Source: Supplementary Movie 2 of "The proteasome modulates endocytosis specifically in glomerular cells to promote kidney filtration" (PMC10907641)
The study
The authors examine what the proteasome does in the cell types of the kidney filter, including podocytes, using human, pig, mouse and Drosophila material and proteasome inhibitors.

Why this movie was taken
It is the inhibitor half of a pair; Supplementary Movie 1 is the vehicle (DMSO) control. Cultured immortalized human podocytes, differentiated for 10 days, were pretreated for 6 h with 1 µM epoxomicin, a proteasome inhibitor, dissolved in DMSO. Rhodamine-labelled wheat germ agglutinin (WGA, red), which binds membrane glycoproteins, was added to the medium at time 0 to mark the plasma membrane and any vesicles internalized from it. Single panel, spinning disc microscope, 100x objective, 37°C. Stacks were recorded every 2.5 min for 50 min (21 frames); whether a single plane or a projection is shown is not stated. No clock or scale bar is visible in the two frames checked. File order points to Movie 2; its description mentions white arrows, not seen in those frames.

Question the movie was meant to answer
Where is the WGA label over time in a podocyte pretreated with a proteasome inhibitor, and how do the plasma membrane and any labelled vesicles behave?

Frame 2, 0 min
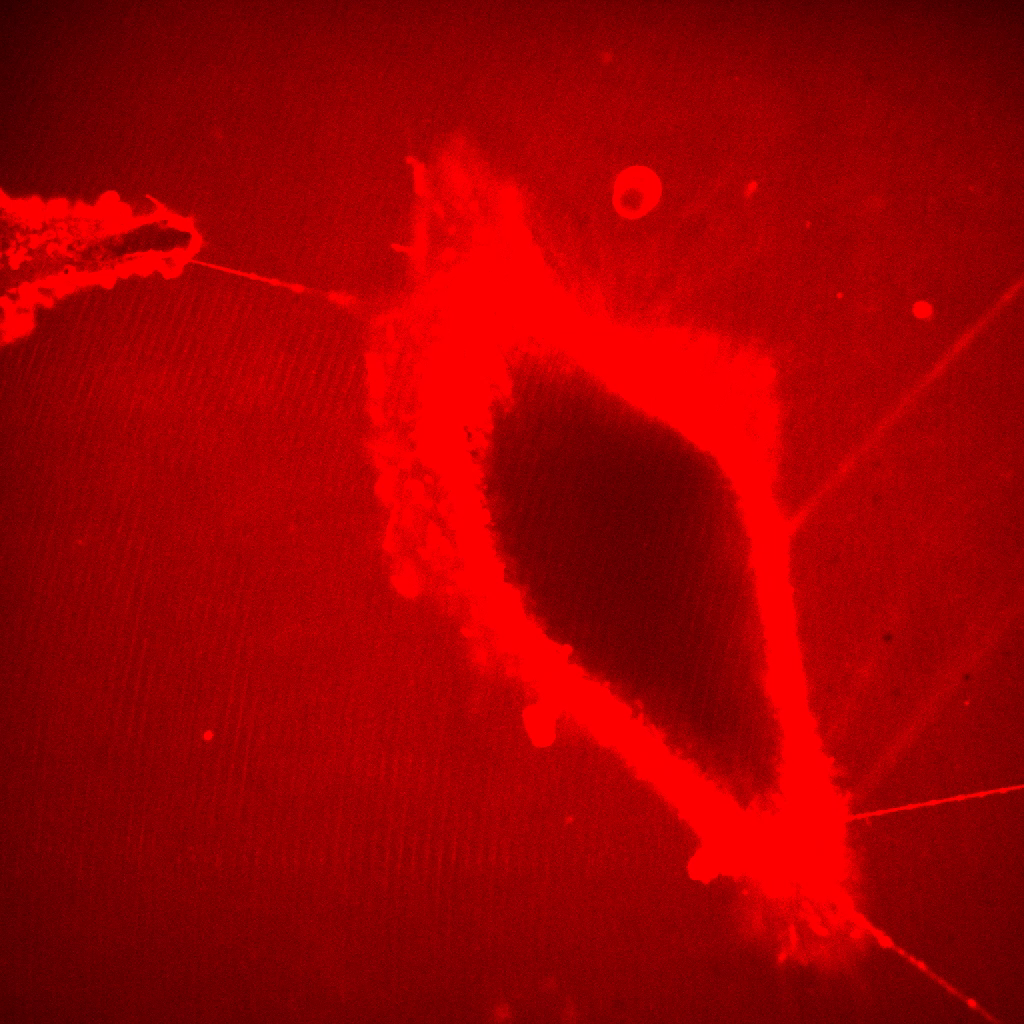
Podocytes are the epithelial cells that wrap the kidney's filtration capillaries, and they depend on constant membrane turnover: surface glycoproteins are endocytosed, sorted in endosomes, then recycled or sent to lysosomes. The proteasome is linked to this traffic because it degrades ubiquitinated cytosolic proteins and maintains the free ubiquitin pool that marks many receptors for sorting. Epoxomicin irreversibly blocks its catalytic sites, so after 6 h these cells probably carry a backlog of ubiquitinated protein. WGA binds sialic acid and N-acetylglucosamine on surface glycans and does not readily cross an intact membrane, so label appearing inside should report uptake.

At time 0 the central podocyte has already bound WGA densely all around its surface, while its interior is darker than the lectin-filled medium, so the membrane is still an effective barrier and no internalized vesicles can be made out. The broad band of label probably includes sloping or folded membrane, and its saturation could hide early vesicles just beneath the surface. The cell extends thin, labelled processes, possibly retraction fibres, one reaching toward a neighbour. Rounded protrusions on both cells resemble blebs, which may reflect stress, but this frame alone cannot attribute them to the inhibitor.

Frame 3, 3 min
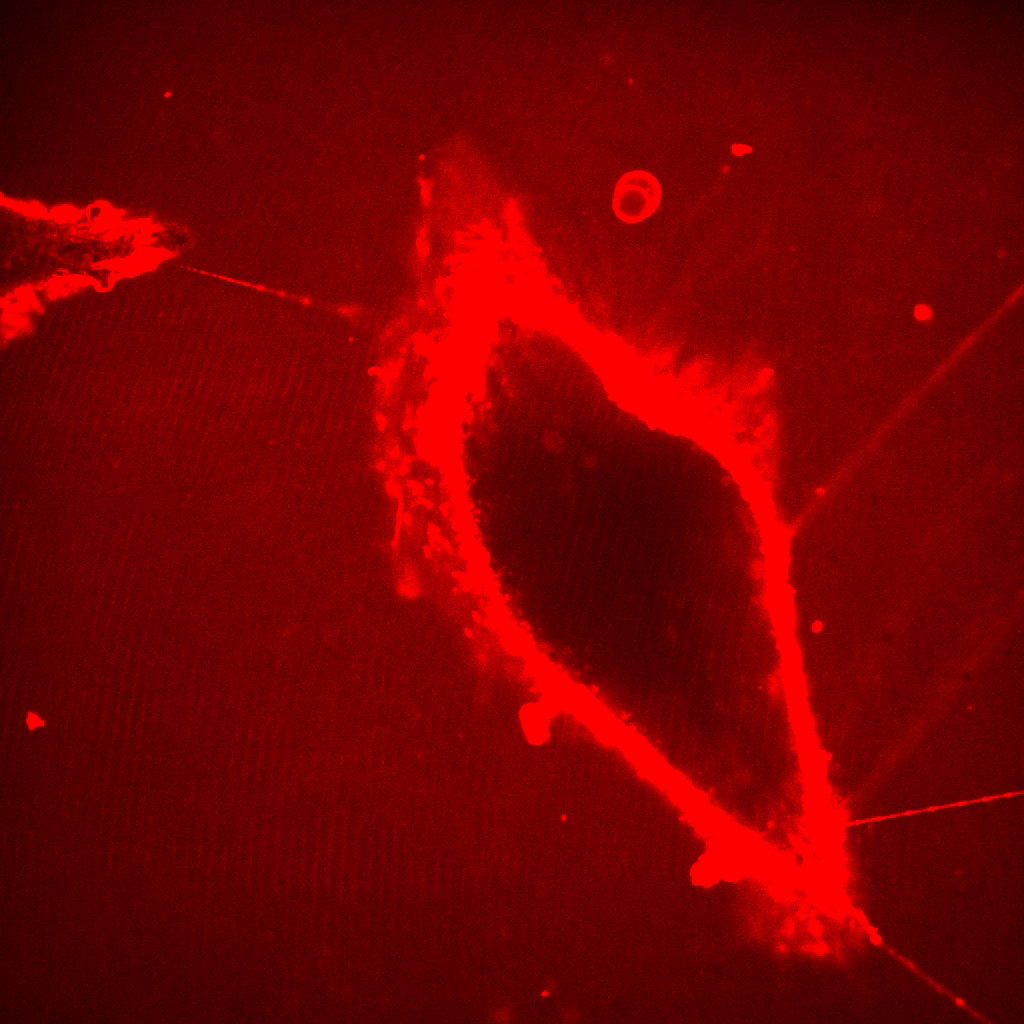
The podocyte may be starting to take up surface glycoprotein. Small WGA-positive dots now sit just inside its membrane, mostly along the side facing the neighbour, and two faint round bodies have appeared deeper in the interior. Clathrin-coated vesicles form within about a minute in other cells, so early endosomes by 3 min are plausible even with the proteasome blocked. Membrane folds would look similar, and the faint bodies could be surface structures above or below the focal plane.

The labelled margin looks thinner and resolves into separate folds and protrusions, but the neighbour's outline and the free ring-shaped body changed too, so a focus shift probably explains much of this rather than retraction. The medium has dimmed, perhaps as lectin mixes or binds to cells, or through bleaching. The cytoplasm remains darker than the medium, so the plasma membrane still excludes WGA. The thin processes stay attached, and the larger blebs persist.

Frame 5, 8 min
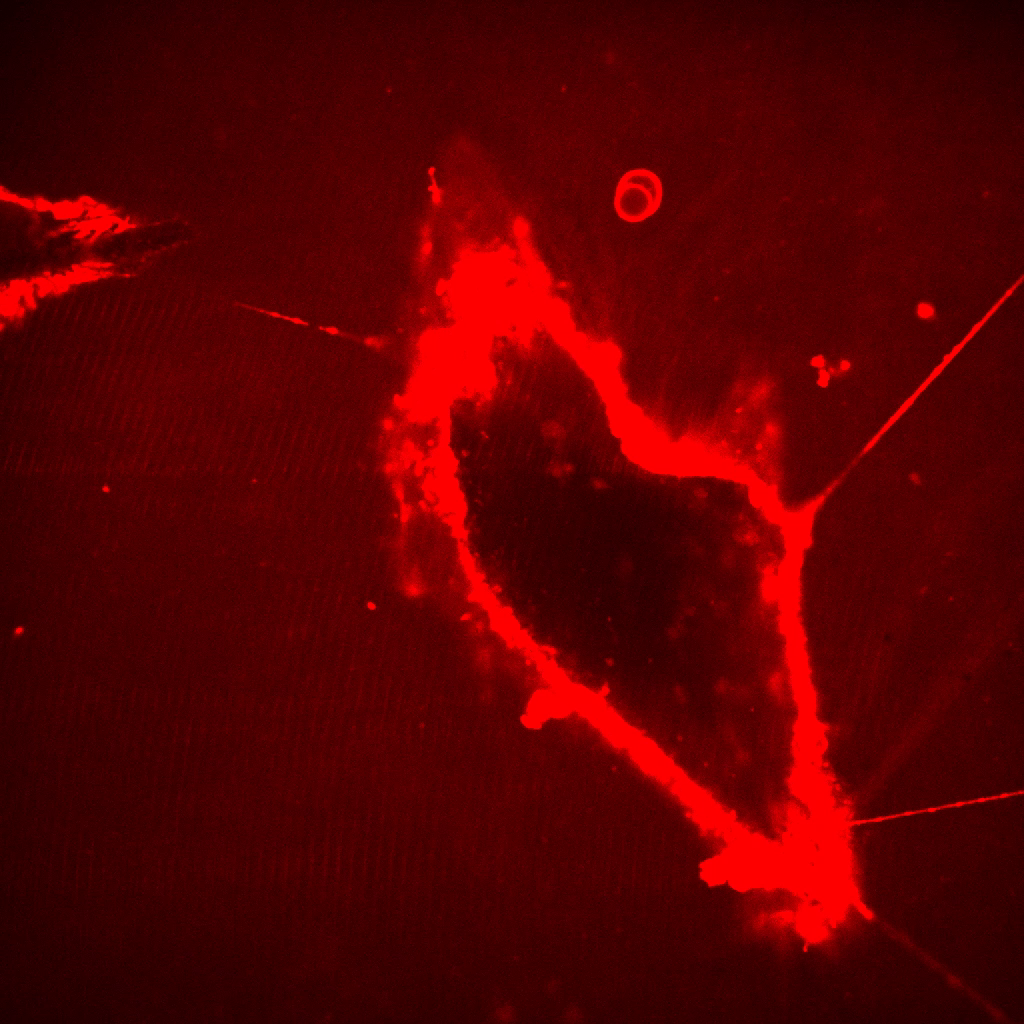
The podocyte is now pulling in one flank while probably continuing to take up surface glycoprotein. On the side away from the neighbour, its margin bends progressively inward between the cell's apex and the base of a thin process, leaving faint WGA-labelled strands outside. A concave edge between points that hold is typical of actomyosin tension with local loss of adhesion. The process now meets the cell at a triangular base and looks sharper, which suggests pulling, although focus could contribute to the sharpness. This uneven inward movement makes real retraction likelier than my earlier focus explanation. The inhibitor's effect on such tension is hard to predict: in other cells Smurf1 sends RhoA for degradation, so proteasome block could raise contractility [PMC10068949], yet blocking the proteasome stopped microtubule-loss contractions in fibroblasts [PMC2705188].

The two faint interior bodies persist and more have joined them, along with small sharp dots. Their gradual build-up favours endosomes, though dorsal surface folds could still look similar. The cytoplasm remains dark, so the membrane has not become generally leaky. The neighbour's labelled rim fades from its tip, but the tip's dark cytoplasm still reaches as far toward the podocyte, so its membrane has probably shifted relative to the focal plane rather than retracted.

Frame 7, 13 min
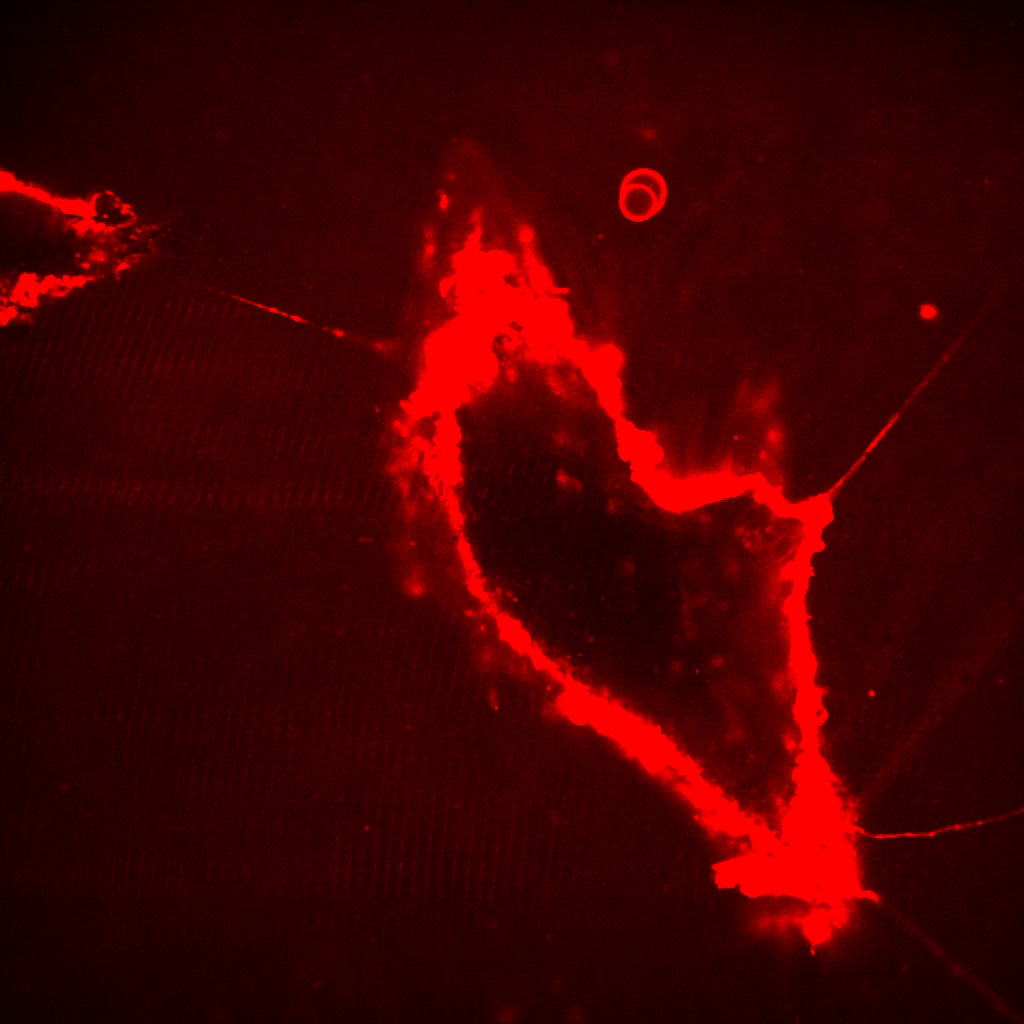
The podocyte keeps drawing in its far flank while tension falls in at least one of its thin processes. The notch between apex and process base deepens, mostly in the first half of the interval, leaving faint WGA-labelled remnants outside that may mark lingering attachments. The process beside the cell's base, straight before, now bends. A slack process implies lost tension, through a yielding anchor or a relaxing cell end. The upper process dims but stays straight, and its corner shifts only slightly outward, so it may still be loaded and the slackening need not be general; focus could explain the dimming.

On the neighbour-facing flank, a protrusion merges into the margin, consistent with bleb retraction or folding back. The neighbour's tip begins to show patchy label over its dark cytoplasm, with a ring-like bleb or vacuole near its edge, so remodelling or a change of plane also affects that cell.

The interior bodies persist without clear accumulation, and the fine mesh beneath the upper corner may be buckled membrane. The dark cytoplasm still argues against general leakage.

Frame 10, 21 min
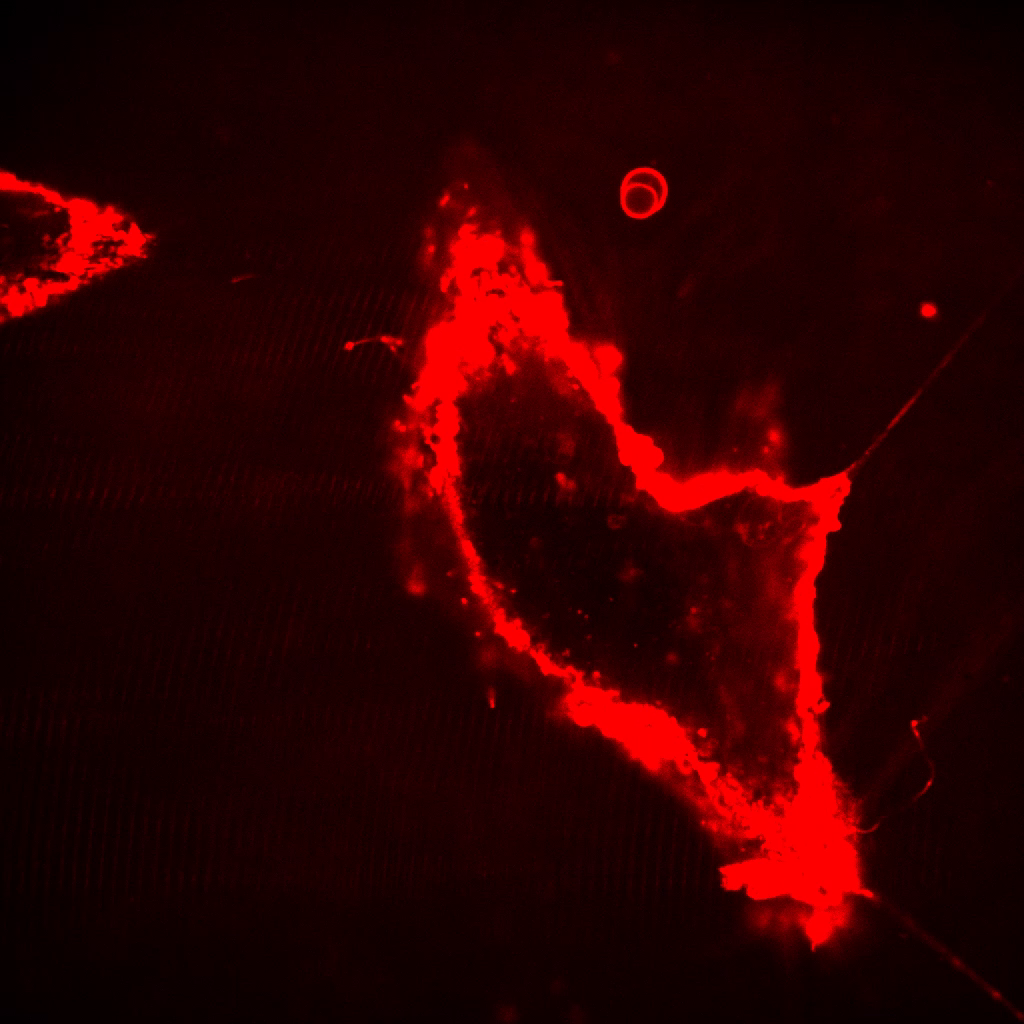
The podocyte is losing two of its thin processes. The one beside its base slackens into waves, then its far end appears within view and curls back toward the cell, so its distal anchor has probably given way or the fibre has snapped. The process toward the neighbour spans the gap at first, then breaks late in the interval, leaving a curled, bead-tipped stump and a small fragment. Such recoil is typical of retraction fibres or thin tethers. The upper process stays straight while its corner is drawn outward to a point, so it probably still bears load. The far-flank notch has largely stopped deepening. Where the protrusion merged, the neighbour-facing margin thickens by roughly a third into a ruffled band, as if membrane were gathering there in folds.

Inside, small WGA-positive dots have become clearer near the neighbour-facing membrane, and a faint ring has appeared deeper in, consistent with slow uptake, though the dimmer medium also improves their contrast. That dimming, with haze along the far flank, weakens the dark-cytoplasm test for leakage; the haze may be overlying membrane. The neighbour's tip is again fully outlined by label but ends well short of where its dark cytoplasm reached earlier, so it has probably drawn back, stretching the process before it broke.

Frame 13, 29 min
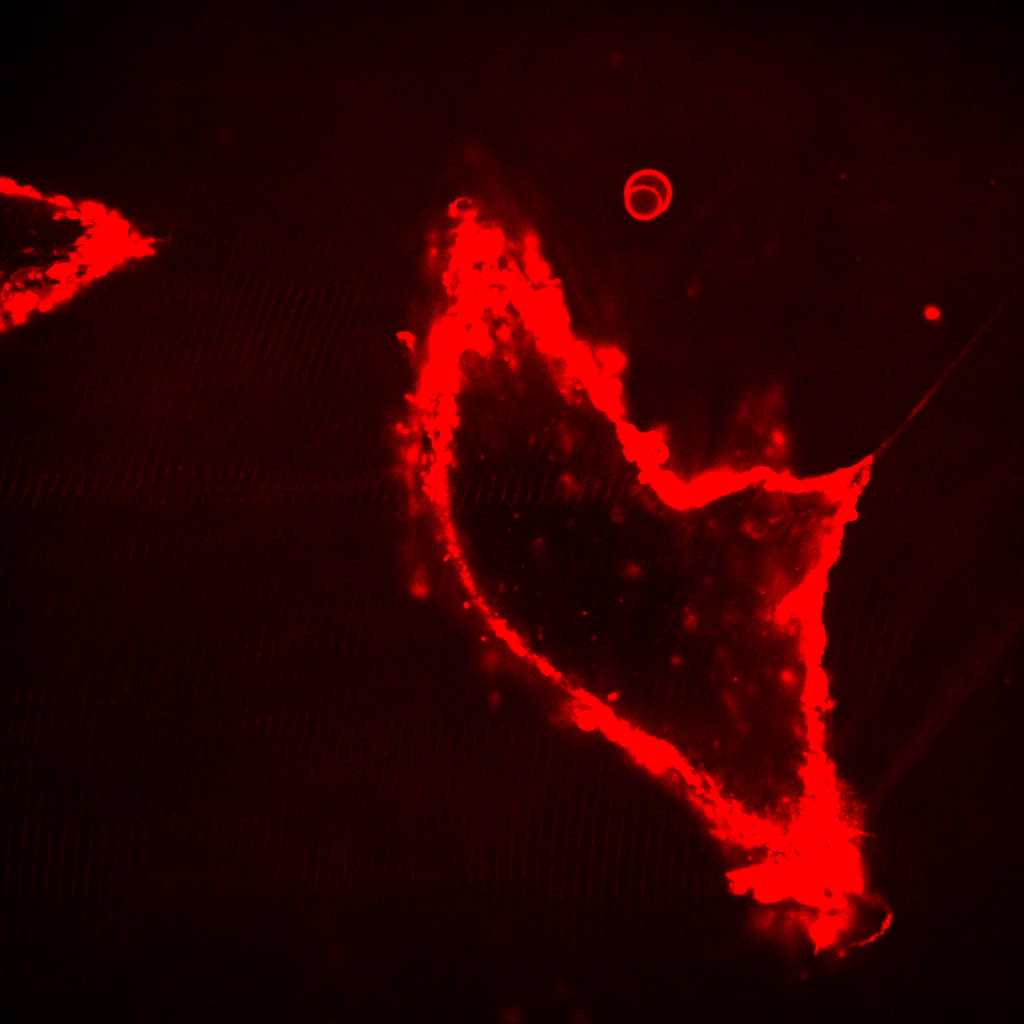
The podocyte loses a third thin process while its upper corner keeps being drawn outward. The process leaving the base stays straight at first, then becomes sharper and wavy, and finally disappears from the gap, leaving a curled stump at the cell. Slackening before recoil again suggests that a distal anchor failed. The neighbour-facing stump shortens to a nub early on, and the curled fragment by the base then vanishes, through resorption or by floating away. Only the upper process clearly remains taut, so it probably carries much of the remaining pull. Below its corner, the flank develops an inward fold, a likely sign of uneven tension.

The neighbour-facing margin thins and smooths mainly from its inner side, as if folded membrane were flattening, although focus could contribute.

Inside, faint bodies persist and one near the far flank sharpens, but several small dots fade. That lack of net build-up weakens my earlier reading of slow uptake: vesicles may be moving or recycling, or endocytosis may be sparse.

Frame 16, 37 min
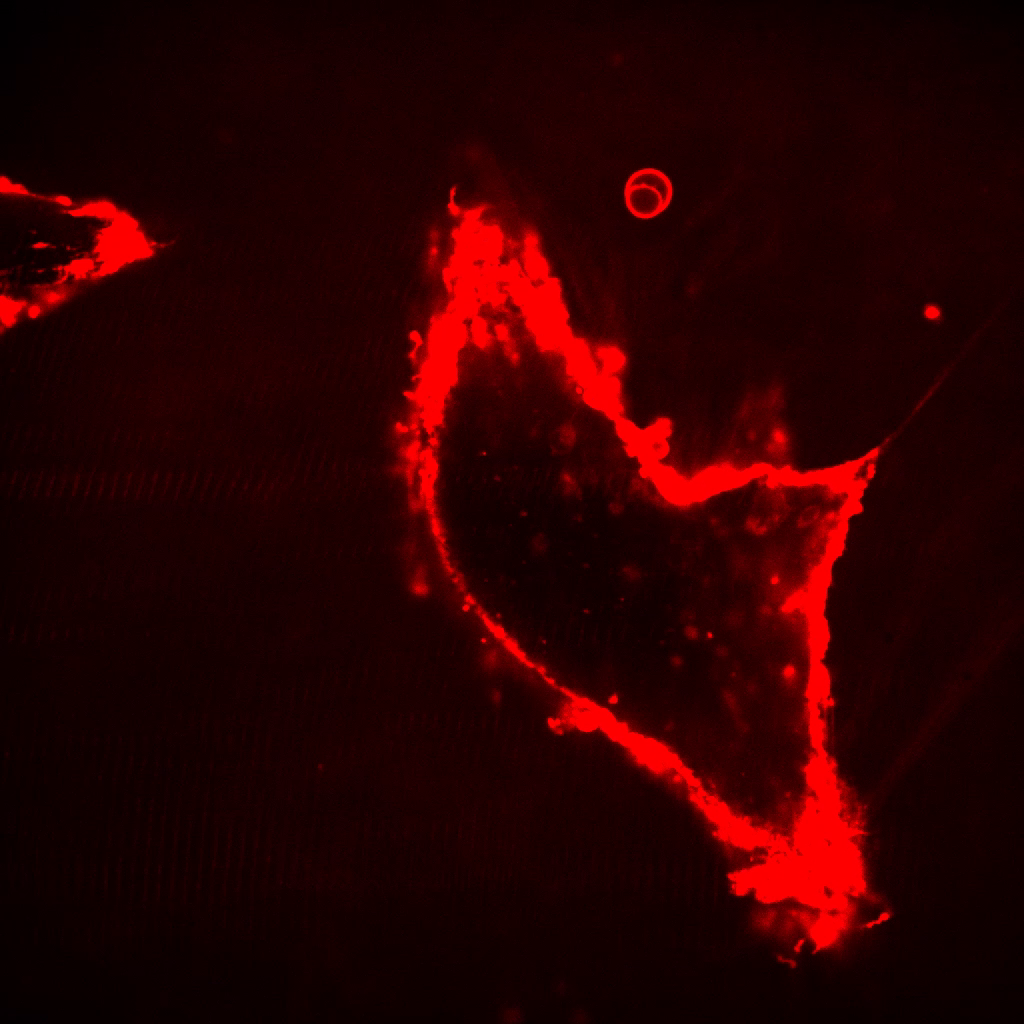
The podocyte's neighbour-facing edge is relaxing outward rather than contracting. Its upper half thins and bows gradually toward the neighbour, and dark cytoplasm fills the area vacated by folded membrane. This extends the earlier flattening and, because the edge itself moves, makes focus alone a weaker explanation; local pressure or reduced cortical tension could drive it. Protrusion also resumes in two places: a second lobe swells from the bleb beside the notch, and a new protrusion emerges from the neighbour-facing margin where an earlier one had merged, so the cell can still push membrane out locally. The opposite flank's inward fold shrinks, so it was probably a transient buckle. The upper corner is drawn slightly farther out along its still straight process, which probably still bears load. The curled stump at the base collapses into a short spur, while the apex's ring-like protrusion opens into a thin filament.

Inside, a few sharp WGA-positive dots appear and persist across successive frames near the far flank, and others remain almost stationary. They could be newly labelled endosomes with limited mobility, but any gain is small and thinner overlying membrane could reveal existing ones. The cytoplasm dims while the medium hardly changes, so there is no diffuse filling by WGA.

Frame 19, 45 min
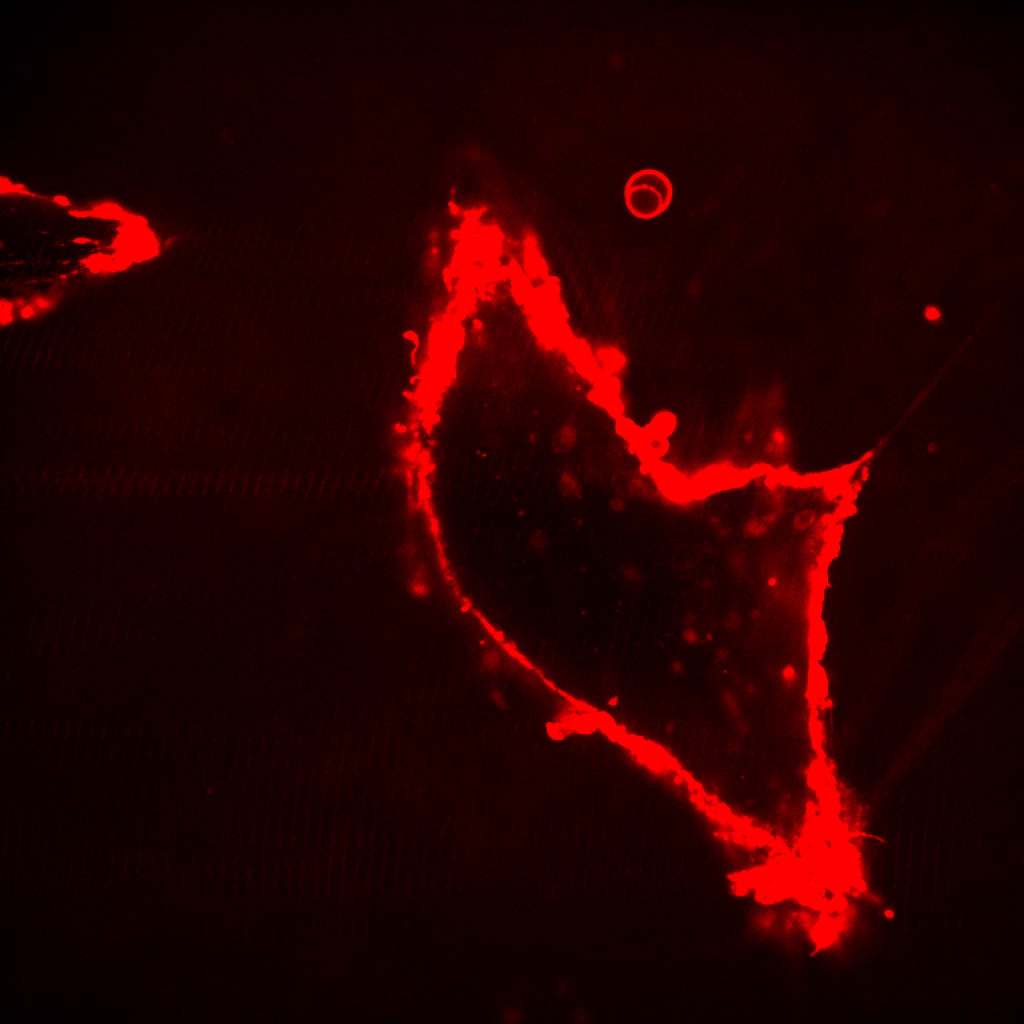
The podocyte's surface is smoothing while its interior gains little label, so 45 min of WGA exposure has produced no clear build-up of labelled vesicles. The far flank's residual fold flattens gradually, supporting a transient buckle, and folded membrane on the apex's inner side keeps thinning, so dark cytoplasm reaches farther toward the tip. The upper corner stops advancing and slips back slightly as its still straight process dims, so the outward pull has at least stalled, although dimming alone does not show lost tension. At the base, the spur gives way to a separate bead, probably a remnant of the broken process. The bleb at the notch rounds up and the new protrusion on the neighbour-facing margin lengthens, showing that local protrusion continues.

Inside, most bodies and dots hold position, while one sharp dot near the far flank fades. Slow or confined endosomes could behave this way, but so could fixed dorsal membrane structures; this persistence cannot separate blocked trafficking from sparse uptake. The neighbour's tip becomes blunter and fuller and begins to advance toward the podocyte.

